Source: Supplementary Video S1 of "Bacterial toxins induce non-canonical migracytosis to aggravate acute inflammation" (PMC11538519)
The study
The authors treat cultured cells and mice with bacterial toxins that inactivate small GTPases, and examine how cells respond, with an interest in migrasomes. Migrasomes are membrane-bound vesicles previously described on the retraction fibres of migrating cells.

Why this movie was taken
It is the live-cell time course for the basic description of cultured cells exposed to one toxin, Clostridioides difficile TcdB3, which inactivates Rho- and Ras-family GTPases. The cells are NRK (normal rat kidney epithelial) cells stably expressing Tspan4-GFP (green), a tetraspanin membrane protein used as a marker of migrasomes and retraction fibres. They were given 0.2 pM TcdB3 and filmed on a spinning-disk confocal microscope. Single panel, one channel; no untreated control is shown in the panel. One image every 5 min, printed clock 0 to 795 min; the exact delay between adding toxin and 0 min is not stated. Scale bar 5 µm.

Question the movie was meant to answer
How do cell shape and the distribution of Tspan4-GFP change over time in the presence of TcdB3, if at all, and where and when?

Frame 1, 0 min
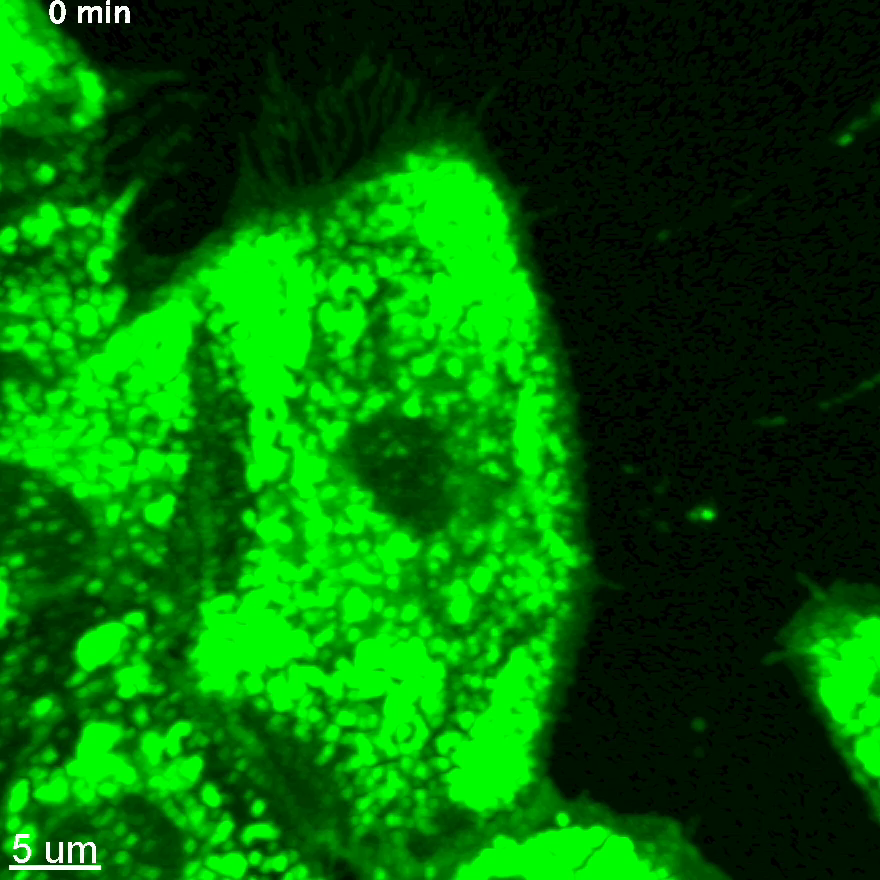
These NRK epithelial cells still have the spread shape that Rho-family GTPases normally maintain: Rac and Cdc42 drive actin-based protrusion at the edge, while RhoA sustains contractility and adhesions. The central cell lies against neighbours on one side and exposes a smooth, broad free margin on the other. Its thin apron carries fine, rib-like processes at one end, probably filopodia or short retraction fibres, and only a few short spikes elsewhere.

Tspan4-GFP sits mostly inside the cell, in densely packed puncta and larger clusters around a dark nucleus. These are probably endosomes and lysosomes, where tetraspanins commonly traffic; the plasma membrane is far dimmer, although display saturation hides differences among the brightest clusters. Sparse spots and short threads on the bare substrate are probably fibre remnants or migrasomes left by earlier migration, so they cannot be credited to the toxin.

From other work, TcdB enters by endocytosis, and its glucosyltransferase domain reaches the cytosol from acidified endosomes and blocks GTPases. The variants differ: TcdB3 is defined by the toxin of strain 1470 (PMC7842947), which glucosylates Rac but not RhoA, B or C (PMC3564072). The movie therefore probes a cell that should lose protrusion and adhesion while keeping Rho-driven contractility. No rounding is evident yet, but the toxin may already be entering, since the delay after its addition is unknown.

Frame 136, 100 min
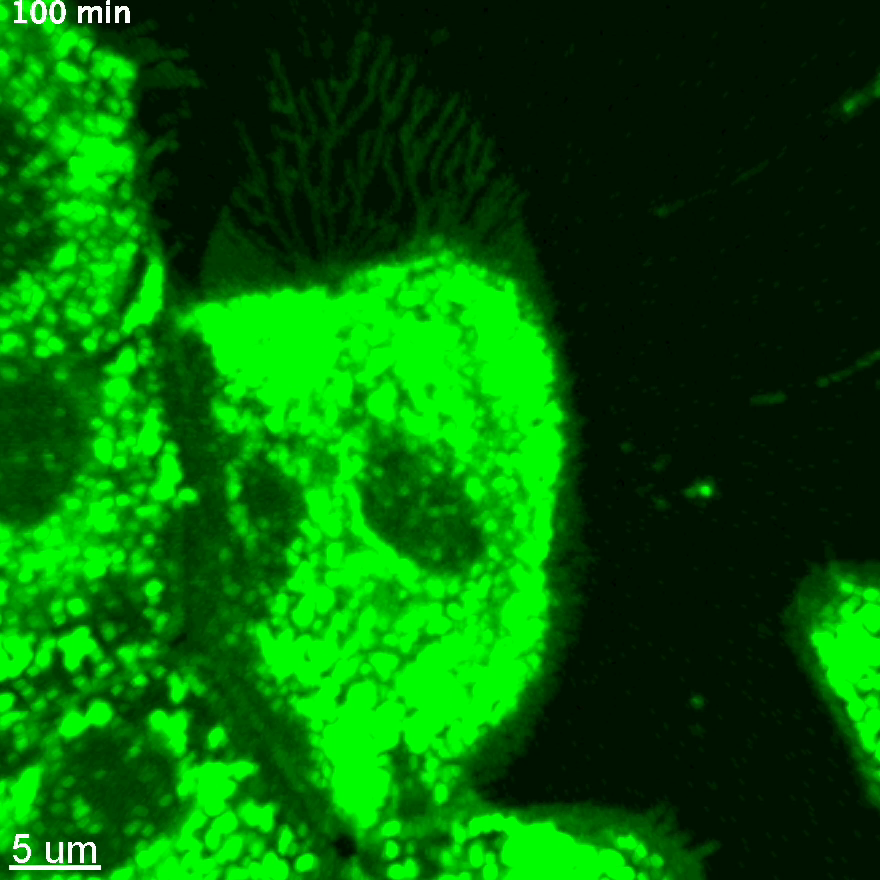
The central cell first pushes part of its body forward, then withdraws from the end that carried the fine processes, leaving them stuck to the substrate as a fan of branched fibres. Over the first 35–40 min the middle of this edge advances about 4 µm into the base of the fan, while the shoulder beside it slips back about 1 µm; some spreading or cytoplasmic flow was still possible. From 45–50 min the whole edge recedes, by about 7–9 µm at 100 min along most of its width, roughly twice as fast at the end as at the start. The fibre tips hold station throughout, so the fibres lengthen by retraction, not outgrowth. This favours retraction fibres over the filopodia I also considered at 0 min.

The opposite end narrows instead of advancing, and Tspan4-GFP compartments pack more tightly, which suggests contraction of the cell rather than directed migration. Probably Rac/Cdc42-dependent protrusion is failing while some adhesions persist; without an untreated control, ordinary retraction remains possible. The long free side is still largely in place, so the loss is local.

The fibres carry faint Tspan4-GFP, with thin membrane webbing at their base, but no obvious migrasome-like swellings yet.

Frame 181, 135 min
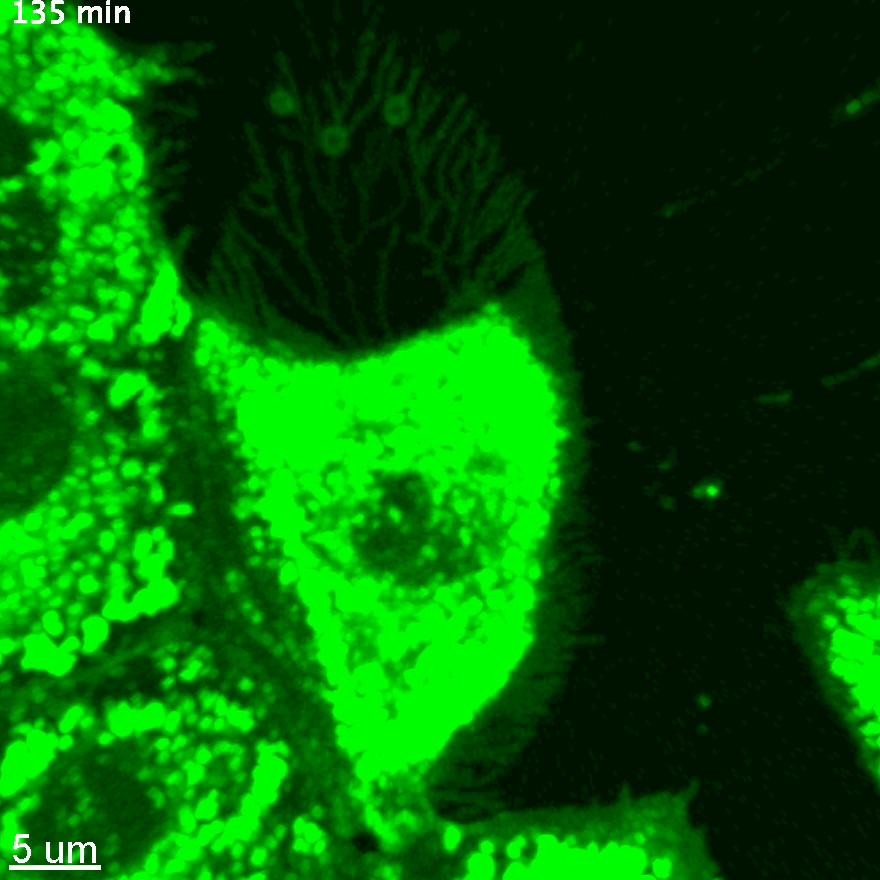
The retracting cell's fibres are now swelling into migrasome-like vesicles. A first faint bulge appears on the outer part of the fan at about 110 min, and by 135 min three hollow, Tspan4-GFP-rimmed spheres, each roughly 1.5 µm across, sit on fibres. They enlarge in place, well away from the cell body, so they are probably local expansions of fibre membrane. Their size and position fit migrasomes, but shape and Tspan4 alone cannot prove identity.

The cell body withdraws another 4 µm or so, and its edge becomes concave between two pinned corners, so remaining adhesions are probably resisting tension. Webbing at the fan's base resolves into separate fibres, and a new fringe appears along the lower free side, so loss of spreading is no longer confined to one end. The granular body also pulls in from the neighbour-facing side and the nuclear profile shrinks, suggesting that the cell is thickening as it contracts. With no advancing front, retraction seems sufficient here to make the fibres.

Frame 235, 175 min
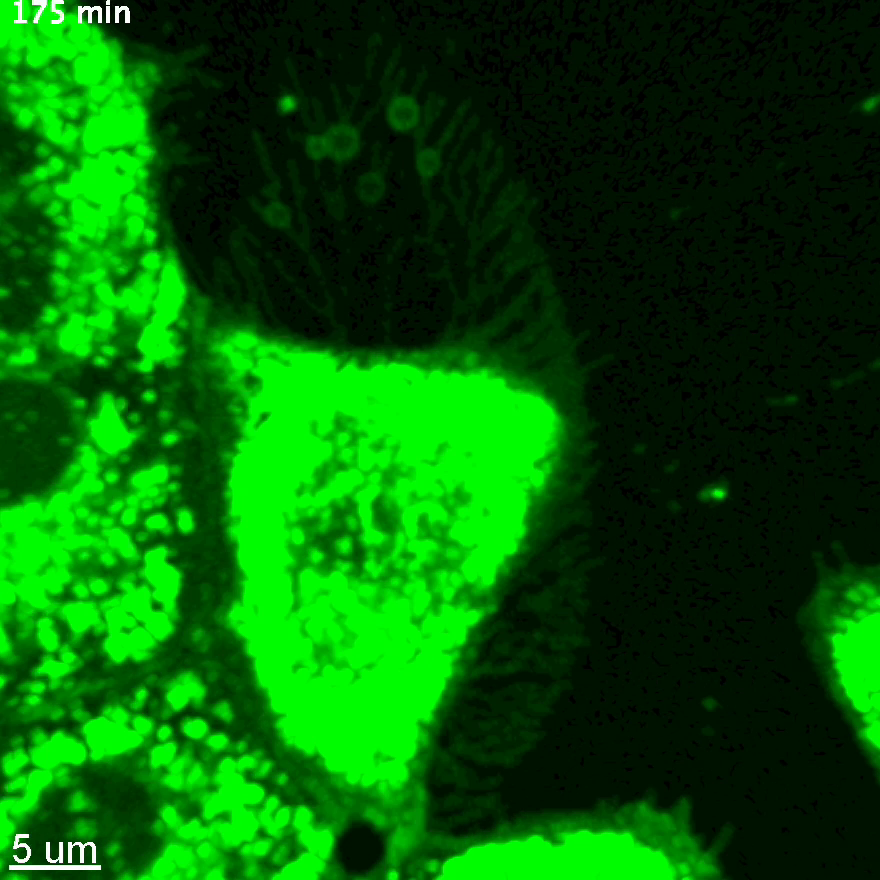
Migrasome-like swelling is spreading along the fan. The first vesicles persist and two reach about 2 µm, while new swellings start at about 140–145 min, some closer to the cell body, and turn into hollow, Tspan4-GFP-rimmed spheres, making at least six by 175 min. Fan fibres also look fainter, so fibre membrane may be feeding the vesicles, though focus or bleaching could contribute. One early vesicle becomes a compact bright spot within a single 5-min step, between 165 and 170 min, perhaps by collapse.

At the fan's base, the pinned corner on the free side gives way and the concave edge straightens, as expected when adhesions release under tension. Retraction now dominates the lower free side, where the body draws back about 3 µm and leaves a broad fibre field. The granular body then bulges back toward its neighbours, so its earlier withdrawal there was not sustained. Puncta increasingly cover the nucleus, supporting thickening. At the lower junction a dark gap, until now a small slit, widens and rounds up, probably as the cells pull on a shared corner.

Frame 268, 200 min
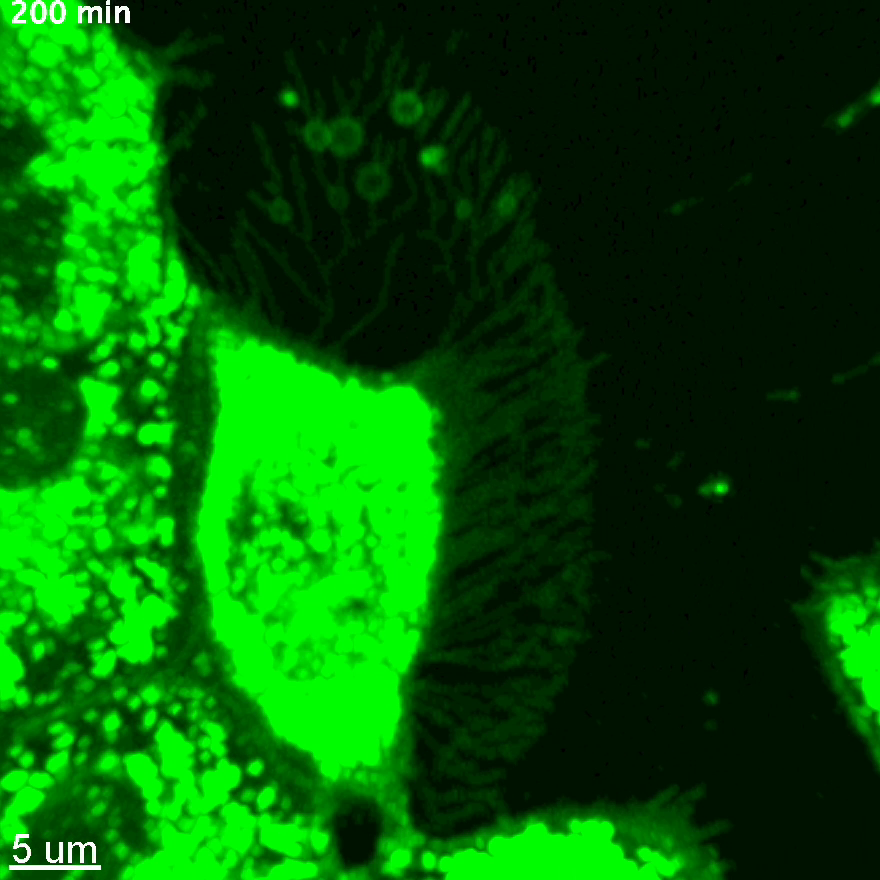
The central cell now gives up most of its remaining free margin. Its upper shoulder draws back nearly 7 µm, slowly at first and fastest in the last 5 min, while the outer boundary of the fibres stays put. The body therefore leaves a nearly continuous fringe of roughly parallel fibres behind it, joining the fan to the lower field. The acceleration suggests that adhesions failed progressively, shifting load onto those that remained. Meanwhile the granular body moves about 1.5 µm toward its neighbours, so the free side is pulling in toward an attached side, with no protruding front.

In the older fan, some fibres become wavy and no longer visibly reach the body, probably because they have slackened or broken. Small new Tspan4-GFP swellings appear on fibres near the shoulder by about 195–200 min, while several earlier vesicles persist. Another hollow one turns compact and bright by 200 min, so this change recurs; collapse or membrane folding could explain it, but focus is not excluded.

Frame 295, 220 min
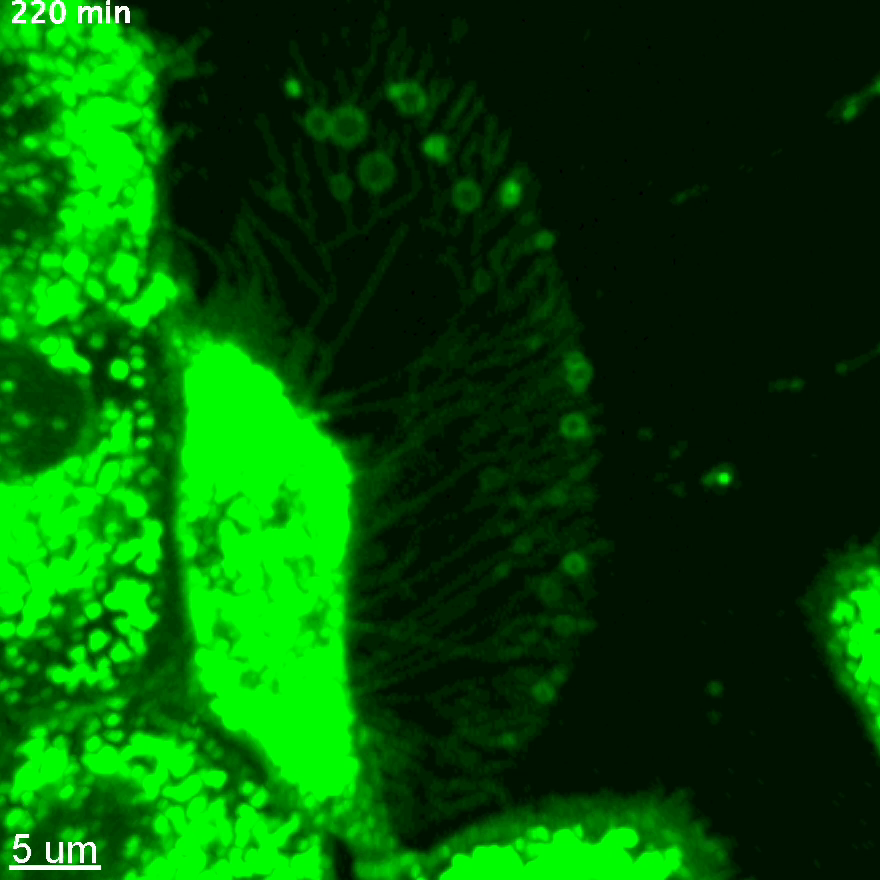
The central cell keeps collapsing toward its attached side, and the newly exposed fringe begins making vesicles. The free side of its body withdraws about 5 µm, roughly 4 µm of it by 210 min, then nearly stalls, perhaps because the contraction that remains is balanced by surviving adhesions and crowding against neighbours. The distal fibre ends stay anchored, so the fibres lengthen to about 13 µm and the dense webbing resolves into straighter strands converging on the body.

From about 210–215 min, Tspan4-GFP-rimmed swellings arise along this outer margin, several already hollow by 220 min. They follow the shoulder's retraction by 10–20 min and favour the oldest, distal fibre membrane, repeating the fan's sequence and supporting local swelling over delivery of ready-made vesicles. Another fan vesicle turns compact and bright.

One wavy fan fibre is now straight and appears to reach the body, so slack explains it better than breakage. The junctional gap narrows to a slit, arguing against steady cell separation there.

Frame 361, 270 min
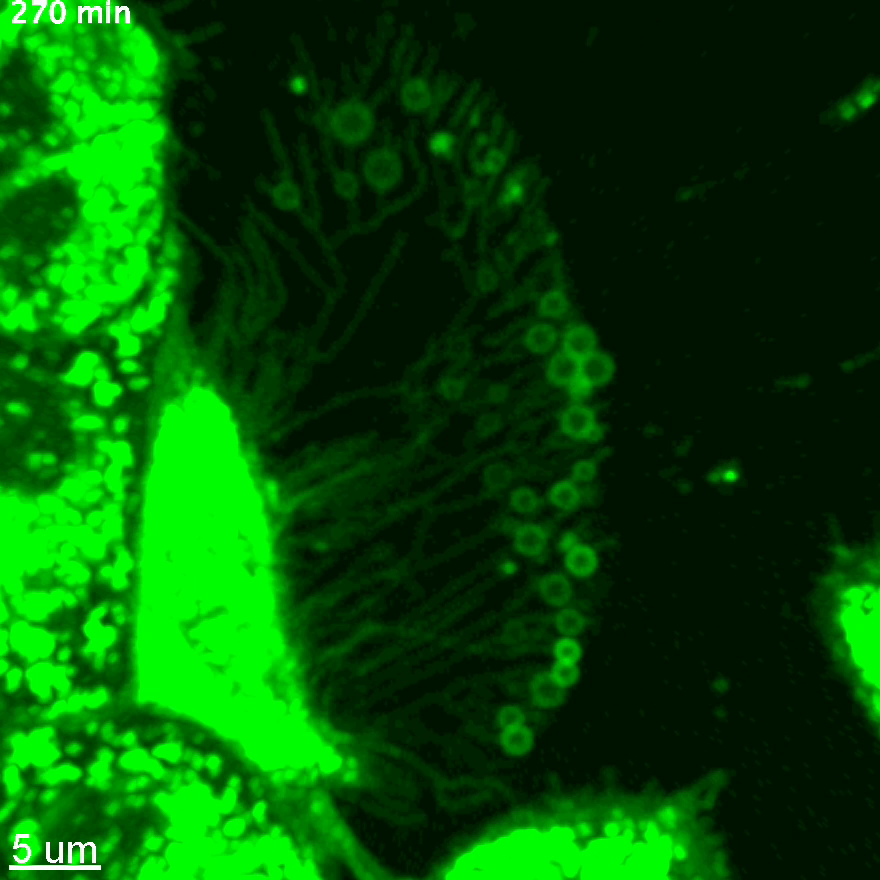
The fringe's fibres are now turning much of their distal membrane into migrasome-like vesicles. About eight scattered swellings at 220 min become a row of roughly 18 hollow, Tspan4-GFP-rimmed spheres by 270 min, many already present by 245 min and most 1–2 µm across. They grow in place near the anchored fibre ends, far from the granular body, which again favours local swelling. The row follows the cell's former edge, so the vesicles probably mark where adhesions held; adhesions themselves are not labelled.

The body withdraws another 4–5 µm while its neighbour-facing side shifts about 2.5 µm the same way, so the cell both narrows and is displaced. The earlier stall was therefore brief, though retraction is slower. Near 225 min one point of the edge is drawn out and then gives way, probably a fibre bundle resisting tension.

In the older fan, large vesicles persist, but one small and one ring-shaped vesicle fade, so growth is not universal. Neighbouring cells' aprons now fray into short spikes, suggesting that they are following.

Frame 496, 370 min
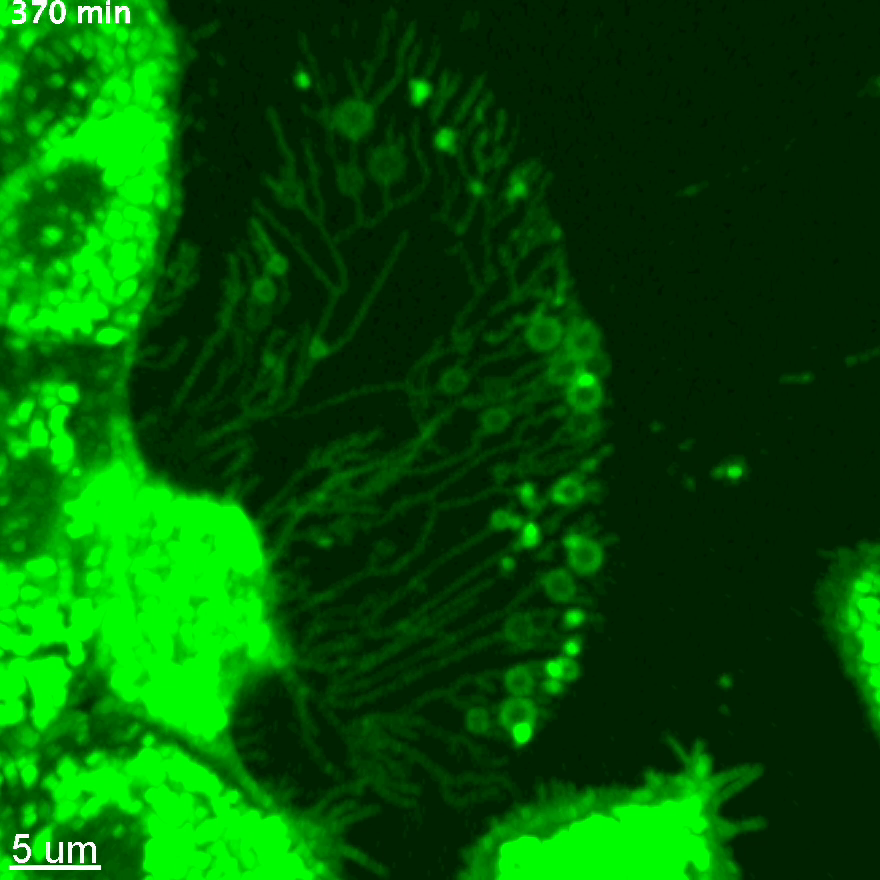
The central cell is now giving up its two ends and becoming a compact block. Its lower tail releases between 285 and 300 min, opening a gap against the lower neighbour. Its upper tip barely moves until about 335 min, then withdraws roughly 5 µm. The free side bulges slightly, then nearly stalls, while the neighbour-facing side shifts inward and becomes hard to separate from that cell. Probably the last anchored corners fail in turn, letting tension round the body.

Fibres left by the upper end no longer visibly reach the body, yet small Tspan4-GFP swellings appear on them by 370 min, supporting local membrane expansion without continuing supply from the cell.

Along the older margin, vesicles are ageing: several hollow ones become compact and bright, while others fade or persist. Because adjacent vesicles stay hollow, focus alone is a weaker explanation; collapse is more likely, with the trigger unknown.

The lower neighbours now leave longer fibres as their edges withdraw, so they are following later.

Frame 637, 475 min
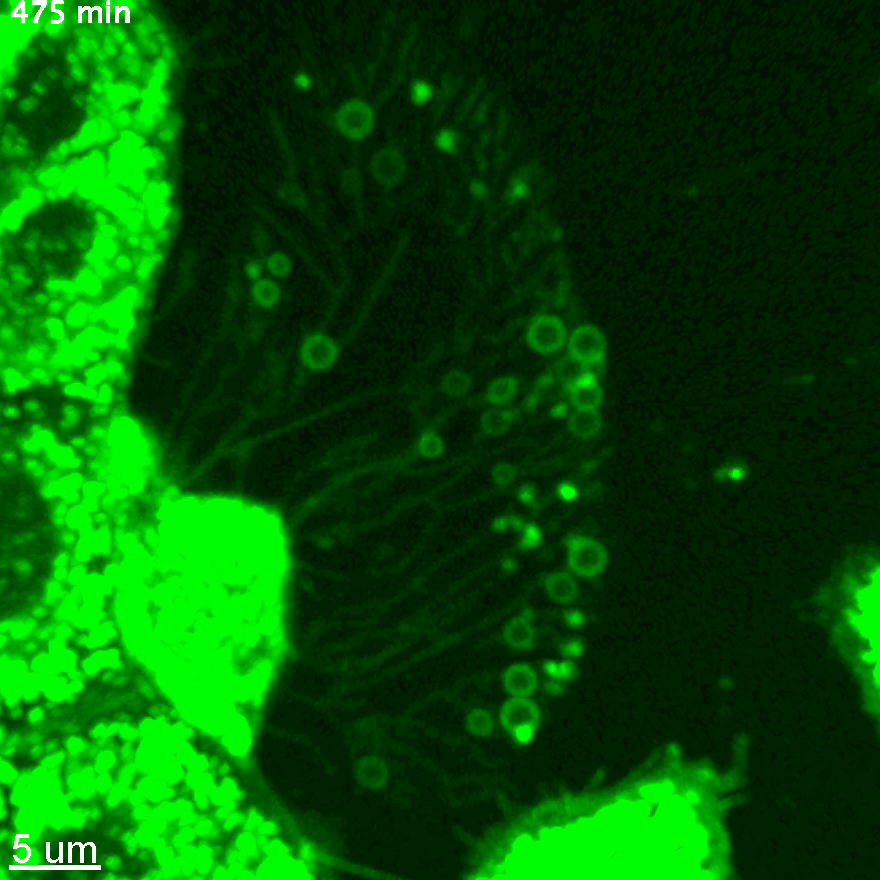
The central cell is rounding up, but it has not let go everywhere: its lower end stays pointed and wedged beside the lower neighbour. Between about 375 and 400 min this end even slides roughly 2 µm back along that neighbour, partly filling the notch beneath the old pinned corner, which is gone by about 405 min. From about 420 min the free side bulges slowly outward by 1–1.5 µm, with no thin protrusion, while the neighbour-facing side becomes convex. Residual cortical tension and pushing by thickening neighbours probably reshape the cell, rather than renewed Rac-driven spreading.

The fibres nevertheless keep making vesicles. A small swelling at a bend in the old fan, present at 370 min, is hollow by about 455 min and reaches 2 µm by 475 min. Others grow nearer the body and among the lower fibres, so late swelling is not confined to the former edge. This happens with the free side nearly stationary, so active retraction is not needed at that moment; stored membrane and tension may suffice.

Many large vesicles persist, while one hollow marginal vesicle becomes compact and bright, as earlier ones did. The fibres dim suddenly after 455 min while vesicle rims sharpen and debris on the glass stays as bright, so a focal shift explains this better than bleaching or fibre loss.

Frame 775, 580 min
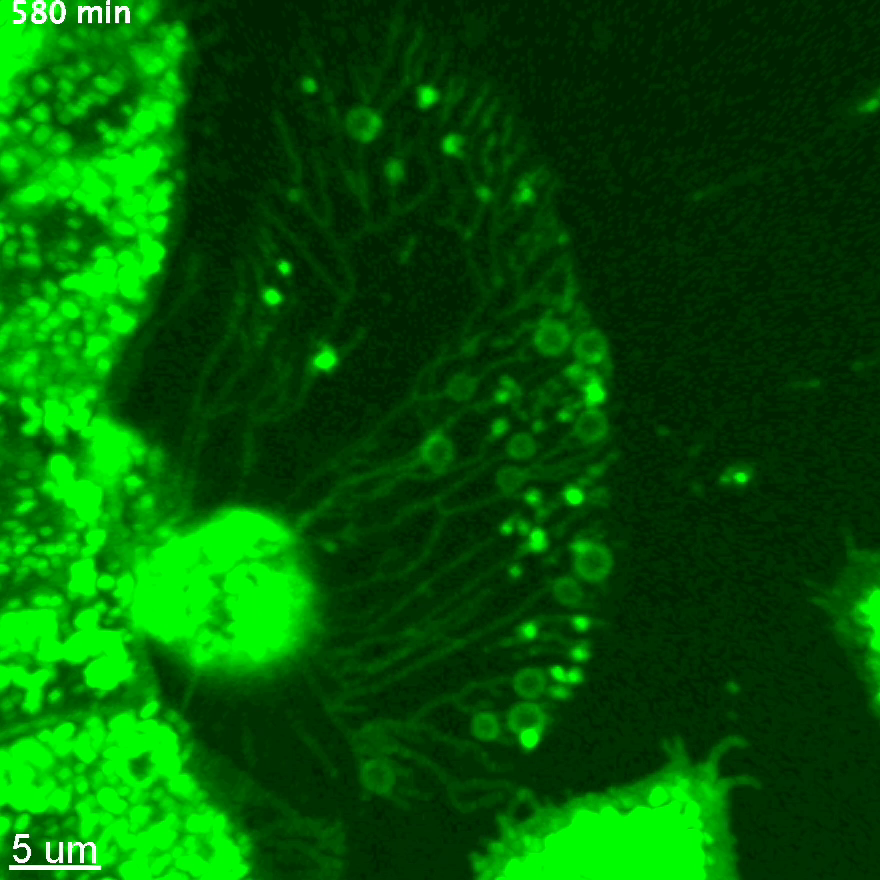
The central cell releases its last wedged end and rounds into a near-sphere. The pointed lower end beside the lower neighbour holds until about 525 min, then pulls up roughly 5 µm by 555 min, fastest in the last 5 min, leaving thin strands and a gap. Probably the last adhesion there yielded abruptly and cortical tension rounded the body. Its free side bulges 1.5–2 µm with a blurred edge and no thin front, as expected if the body rises out of the focal plane. It still touches its neighbours at the side, while the lower neighbour retracts and leaves its own fibres.

Vesicle loss now rivals growth. Two neighbouring fan vesicles become compact and bright by about 490 and 505 min, and the large late one stays hollow to 565 min, then compacts by 570 min. The straight fibre beside it is still whole at 570 min and breaks into fragments only by 575 min, so the break did not trigger this collapse; the collapse may instead have strained the fibre. Tspan4-GFP within the vesicle's footprint does not fall as it compacts, which fits loss of volume with the membrane kept. Other vesicles near the margin still enlarge.

